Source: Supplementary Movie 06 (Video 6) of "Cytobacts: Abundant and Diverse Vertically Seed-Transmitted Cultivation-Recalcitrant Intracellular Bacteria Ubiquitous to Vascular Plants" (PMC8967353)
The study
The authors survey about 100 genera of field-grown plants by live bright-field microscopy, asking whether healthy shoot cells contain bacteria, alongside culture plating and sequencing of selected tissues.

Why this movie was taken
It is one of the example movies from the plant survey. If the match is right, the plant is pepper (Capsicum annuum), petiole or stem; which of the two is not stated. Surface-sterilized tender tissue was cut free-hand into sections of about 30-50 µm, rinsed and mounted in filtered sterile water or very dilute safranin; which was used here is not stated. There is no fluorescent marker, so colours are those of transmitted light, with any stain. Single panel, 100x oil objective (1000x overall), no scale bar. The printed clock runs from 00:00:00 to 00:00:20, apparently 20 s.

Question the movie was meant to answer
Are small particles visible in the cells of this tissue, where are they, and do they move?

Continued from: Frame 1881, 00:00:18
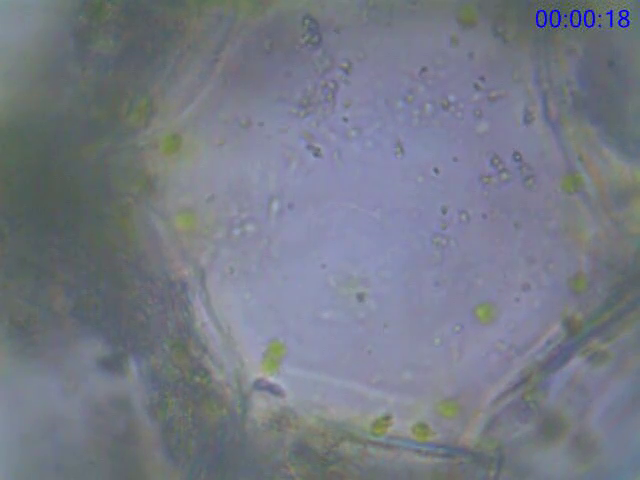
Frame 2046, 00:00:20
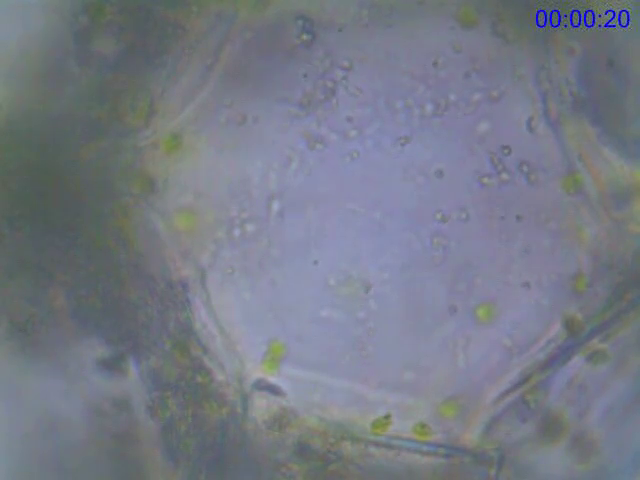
The cell's grouped particles are not all firmly held. In the small group between a main cluster and an inner chloroplast, the outermost round body of a crosswise row drifts off by about a chloroplast's diameter in roughly 1.5 seconds, while the bodies beside it largely keep their layout. A small dark dot in the same group swings from below to beside a round pale body, so the two look like a pair turning, but they may lie at different depths. Loose attachment, or suspension close to a surface, would allow both. The main clusters and inner chloroplasts stay put, still without streaming.

Of two free dots below that group, one moves unevenly toward the inner chloroplast by a little more than a chloroplast's diameter in about 1.5 seconds; its neighbour moves the same general way by about two-thirds of a diameter, so a slight local drift may add to their diffusion. Elsewhere a dot goes out by about a chloroplast's diameter and then back most of the way, so no flow carries the whole field. These paths are long for a 1 µm body; smaller particles or weak swimming could also explain them.

By the end, the movie supports mostly held particles among jiggling ones. It shows no convincing sustained swimming, and does not establish bacterial identity or intracellular location.

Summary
The system is probably a pepper ground-parenchyma cell, a type normally filled by a vacuole with a thin cytoplasmic lining. At 0 s, chloroplasts sit by the walls and a few further in; particles about 1-2 µm across, if the chloroplasts are about 5 µm, lie singly, in rows and in clusters. From about 2 s focus leaves this layer and crosses a clear space holding separate dots (4-7 s). Near 8.5 s it reaches a second particle layer with its own chloroplasts, probably the lining of the opposite face. It recrosses the space (9-10 s) and returns to the first layer (11-13 s, 16-20 s), with an excursion beyond it at 13-16 s that brings up an arc of particles, so this face is probably curved. The largest clusters and the inner chloroplasts are in place each time, probably held by cytoplasm or a wall face. Not everything is held: between 0 and 12 s an upright row beside a main cluster is replaced by a crosswise one, and a member drifts off at 18-20 s. Free dots mostly wander as expected for Brownian motion, with a few longer paths (2-3, 5, 17-20 s). No streaming appears, but this cannot show whether the cell is living or injured.

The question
The movie answers it partly. Small particles are clearly visible: tens of them lie within the cell outline in the first layer (0, 12, 20 s) and tens in a second layer (8.5 s), with separate dots between. Some move. Main clusters stay put; about a third of the dark bodies that can be tracked are clearly mobile, and taken together their successive steps are almost uncorrelated, as in Brownian motion. Steady runs of about 3 µm per second in most of them would have stood out. A single run, as at 2-3 s, is not excluded as swimming. Whether the particles are inside the cell is unresolved: two lined faces make a wide-open cell less likely, but similar dots move outside. Their identity is also open: bacteria, mitochondria, small plastids, lipid droplets and crystals remain candidates. In banana sections, motile particles were 1 µm or less, while mitochondria and plastids were stationary bodies of roughly 2-5 µm (PMC4038436), so size and stillness leave organelles plausible for many of the held ones here.

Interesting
1. Stable clusters lie close to groups that turn or lose members (0, 12 and 20 s). This could reflect weak adhesion to a surface or damaged, fluid cytoplasm. I am fairly sure that mobility differs, but unsure of the cause. Longer tracking at fixed focus, with a plasmolysis test and fixed cells as controls, would help.

2. A round outline three to four chloroplasts wide in the first layer, clearest at 12 s, has a granular greenish patch at its edge; a second outline, about two chloroplasts wide, lies at another place and depth (7 s). Either could be a nucleus, a vesicle or a bleb. My confidence is low. DNA and membrane dyes with optical sectioning would separate these, and a DNA dye could also test the particles.

3. A granular mass lies beyond the opposite wall, with a chloroplast among the granules (6-7 and 9 s). It could be mixed contents of a cut cell, a source of loose particles, or partly crystal sand. Spillage is my guess. Polarized light, iodine for starch, and thicker sections with intact cells would test it.

